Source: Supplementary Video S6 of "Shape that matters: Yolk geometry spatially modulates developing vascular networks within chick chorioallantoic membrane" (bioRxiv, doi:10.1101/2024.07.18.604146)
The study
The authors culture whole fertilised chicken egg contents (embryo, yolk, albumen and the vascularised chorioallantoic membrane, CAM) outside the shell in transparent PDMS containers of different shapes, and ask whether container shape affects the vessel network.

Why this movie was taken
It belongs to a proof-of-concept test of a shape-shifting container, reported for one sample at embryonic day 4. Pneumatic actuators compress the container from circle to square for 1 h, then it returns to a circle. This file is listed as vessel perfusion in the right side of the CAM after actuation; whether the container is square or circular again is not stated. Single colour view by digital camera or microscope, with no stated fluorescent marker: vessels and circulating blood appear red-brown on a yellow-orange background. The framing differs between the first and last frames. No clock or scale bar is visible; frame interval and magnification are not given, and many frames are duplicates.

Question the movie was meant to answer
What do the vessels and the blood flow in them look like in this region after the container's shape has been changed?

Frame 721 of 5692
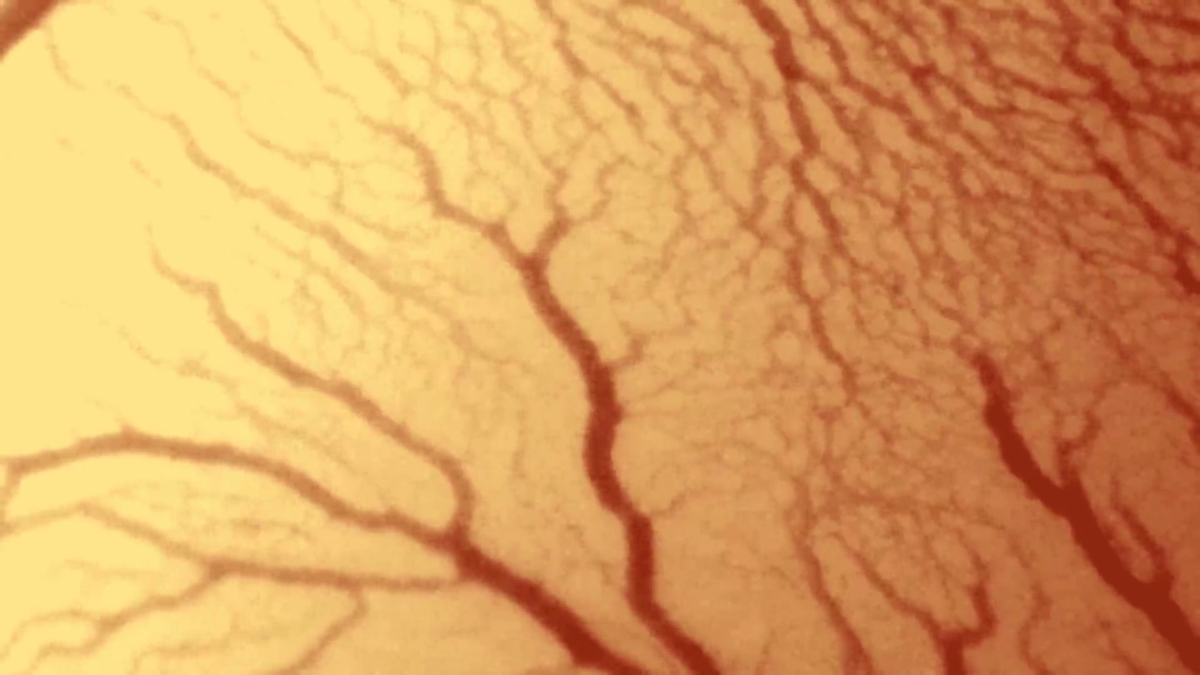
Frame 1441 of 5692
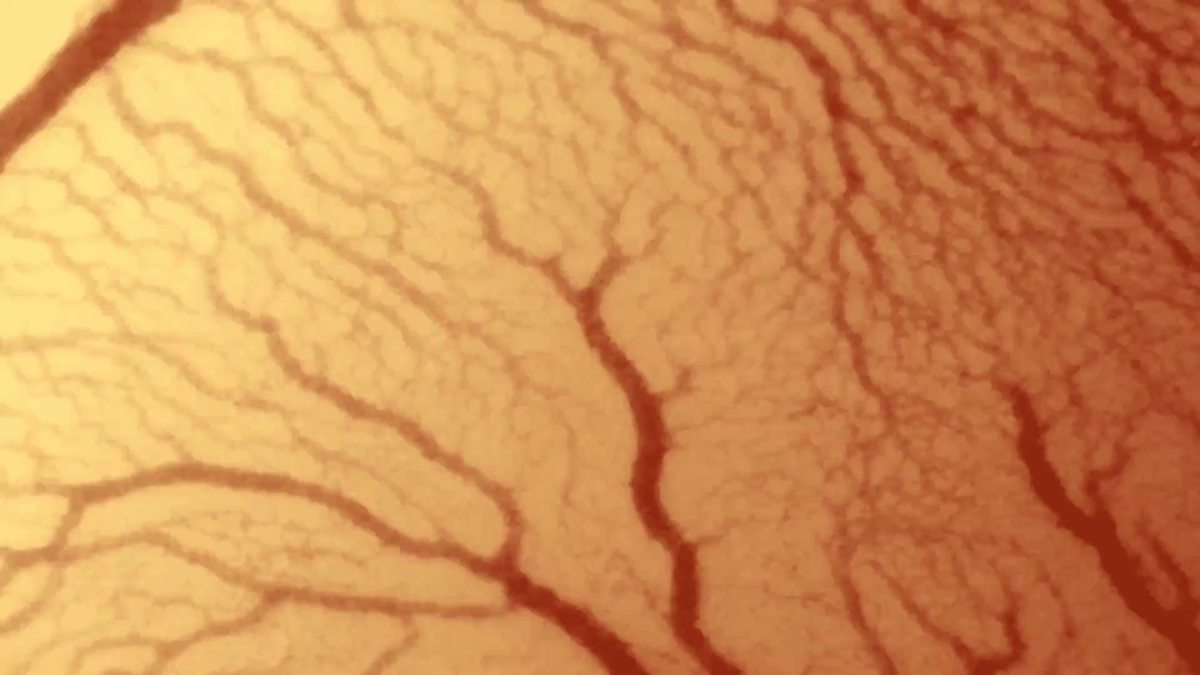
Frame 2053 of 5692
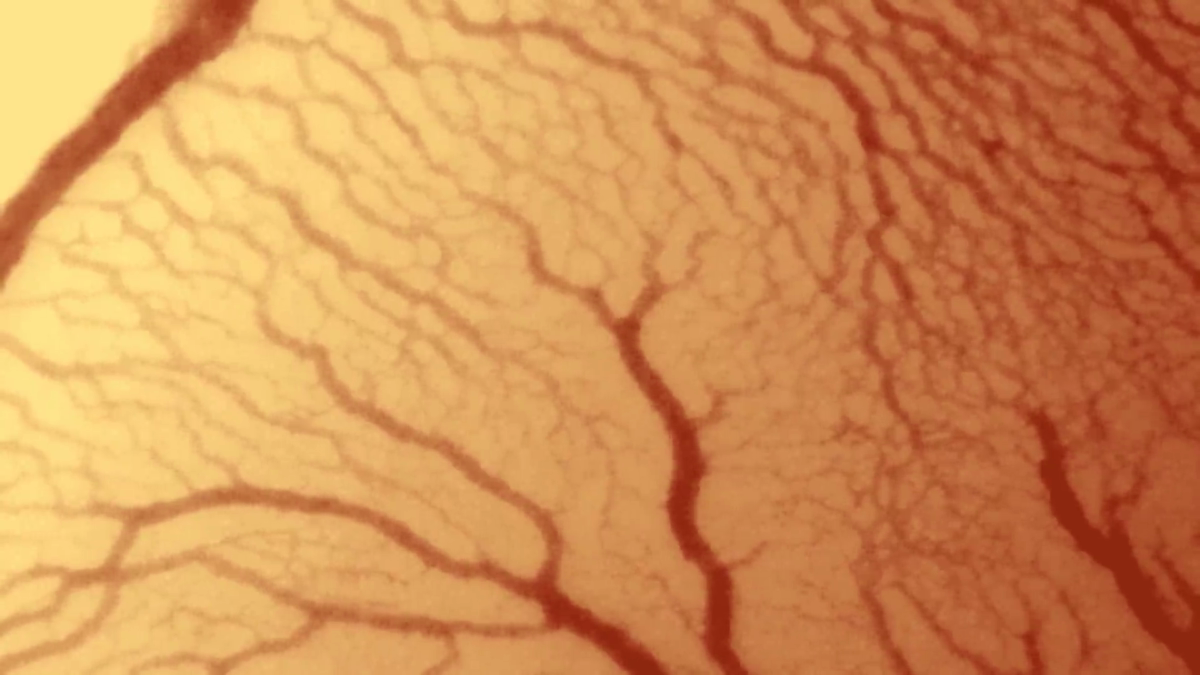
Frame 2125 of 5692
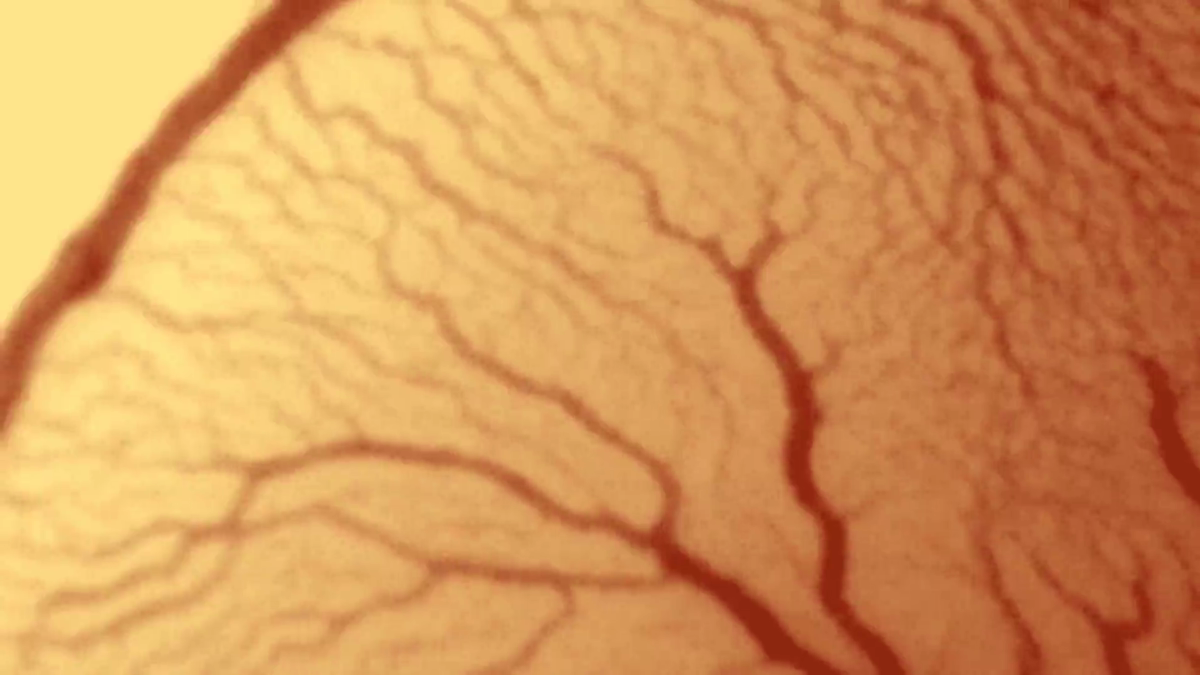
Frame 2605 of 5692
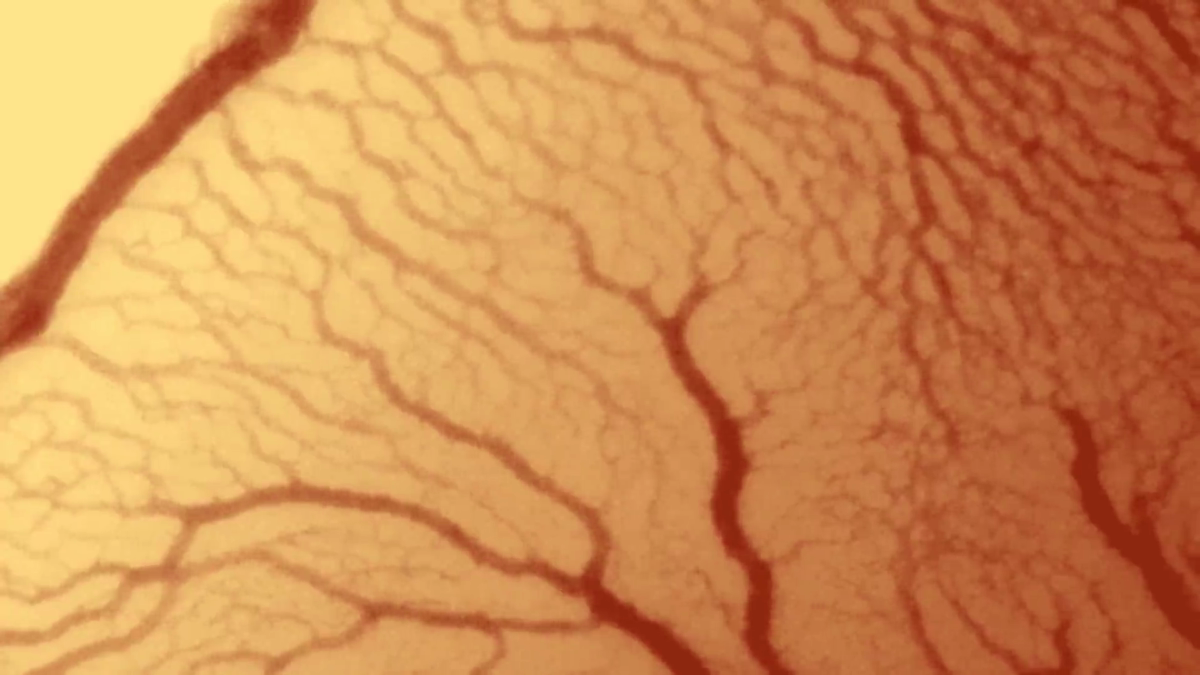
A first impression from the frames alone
The perfused bed is bounded by a sinus terminalis-like rim, so it is probably yolk sac rather than CAM. Seen: one broad vessel bounds the bed. Plexus blood moves toward it in the steady stretches, it carries blood along the edge (clearest 2641-4521), and no network is resolved outside it when exposure allows (4876-4881, 5209). Known: the chick yolk sac vascular area is bounded by the sinus terminalis [PMC11785533], and the allantois is usually small at day 4. Inference: the movie tests perfusion of yolk sac vessels, which differ from CAM in attachment, tension and drainage, so the label affects how a container-shape result is read.

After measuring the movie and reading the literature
The filmed "CAM" vessels are probably yolk sac
In one day-4 chick egg, the vessels filmed as chorioallantoic membrane end at a broad ring vessel that surrounds the vascular field on the yolk, the ordinary layout of the yolk sac circulation, although no sections or stalk tracing were available to prove it.

What is missing comes first. No sections, stalk tracing or dye filling exist for this egg, I could not register the movie to its box in the figure, and blood flow along the rim could not be confirmed. The yolk sac identity is therefore an inference, for one egg.

At day 4 the chick yolk sac circulation sends blood through a plexus into vitelline veins and a ring vein, the sinus terminalis, which edges the vascular area. The allantois appears from day 3, and its fusion with the chorion to make a CAM starts around E5. The movie is labelled CAM; the first reader suspected yolk sac.

The rim is real. It is about 39 px wide against 11 px for plexus vessels and receives a side vessel. Beyond it, in the one band exposed well enough (4881-4891), no network is found; an injected one of a quarter of plexus contrast would have been, a tenth would not. One short streak outside remains unexplained.

Plexus blood moves toward the rim, with reservations. Of 81 segments, 42 had a detectable direction and 40 of these point outward. Of 60 vessel lines 16 passed, all outward; but 8 of 60 background lines passed too, 7 outward. Some of the signal is therefore not specific to resolved vessels. Along the rim, nine tracks conflict; the test would have caught moderate flow with strong texture but not fast flow.

The deciding evidence is the paper's own Supplementary Figure S6. It shows the whole field with both movie boxes: a ring around the field, lateral trunks on both sides of the embryo, and midline vessels. Video S4, apparently the same egg, shows the ring well inside the yolk edge. Video S5, boxed inside the ring, shows no rim, as expected. That is the textbook yolk sac plan. No allantoic sac is seen spreading over the bed, though a small one near the embryo could be missed.

The authors draw attention to the ring themselves: "marginal vessel", "yolk sac membrane of CAM tissue", marginal vessels "at the CAM boundary". They do not say that the tested network is yolk sac. The nearest paper I opened describes this flow route at the same day under the right name. What is left is a naming correction, useful to those comparing these data with CAM assays, but no new phenomenon. Whether it changes how the shape result should be read was not tested.

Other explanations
1. CAM or allantois as labelled (about 0.04). For: the authors' name; CAM is incipient at E4-5. Against: no allantoic sac is seen spreading over the bed in S4 or Fig S6, and the field encircles the embryo far out on the yolk.
2. A small allantois near the embryo with a yolk sac bed. Compatible with the main reading, and not excluded at this resolution.
3. A large vein inside the bed, with network beyond (about 0.03). Against: nothing found outside, where a network at 25% of plexus contrast would have been detected, and the ring seen in the whole view. For: the one streak outside; only one band tested; fainter networks undetectable.
4. A fold, container edge or meniscus (<0.01). Against: it has vessel colour, varying width and a joining branch, and moves with the tissue.
5. Outward motion as registration residue. In part possible: 7 of 8 passing background lines also point outward. Against it as the sole cause: more vessel lines pass (16 of 60 against 8 of 60), and the vessel signal is about three times background at 16 px. If this rival were wholly right, the rim and whole-view evidence would still stand.

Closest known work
Nearest: PMC9474685 (opened by passages). Day-4 chick yolk sac membrane, HH22-24; blood goes through the plexus into the sinus terminalis, with four vitelline veins labelled. Same: stage, anatomy, flow route. Differs: drug study in ovo, correctly named.
PMC11785533 (opened): review; the sinus terminalis bounds the area vasculosa, allantois from day 3. Same anatomy; no perfusion or confinement.
PMC4821564 (opened by passages): CAM incipient E4-5, fusion E5-E12. Timing only.
PMC11198391 (opened by passages): same group, EDD4 tissue also called CAM, external flow instead of shape.
Left as new: only the naming correction for this preprint; I found no paper making it in searches 23-25, 29, 30, 35, 37, which cover titles and abstracts of open papers.

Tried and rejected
Flow along the rim: nine tracks, displacements to +/-90 px, no consistent direction; injection shows sensitivity at 18-60 px per step at half noise amplitude, none at 150. Large-trunk kymograph: vessel centre near black level, so arterial flow in trunks is not claimed. Most hand-drawn paths gave no consistent lag-1/lag-2 shift. Reading 40/42 as vessel-specific: narrowed after background lines also leaned outward, 7 of 8. Frame 5209/5211 as evidence for the outside: dropped, decoding damage. Matching the movie to its Fig S6 box by eye: orientation ambiguous. Side remark: vascular fields in Fig 6B and Fig S6 look different in pattern; whether they are different eggs cannot be told.

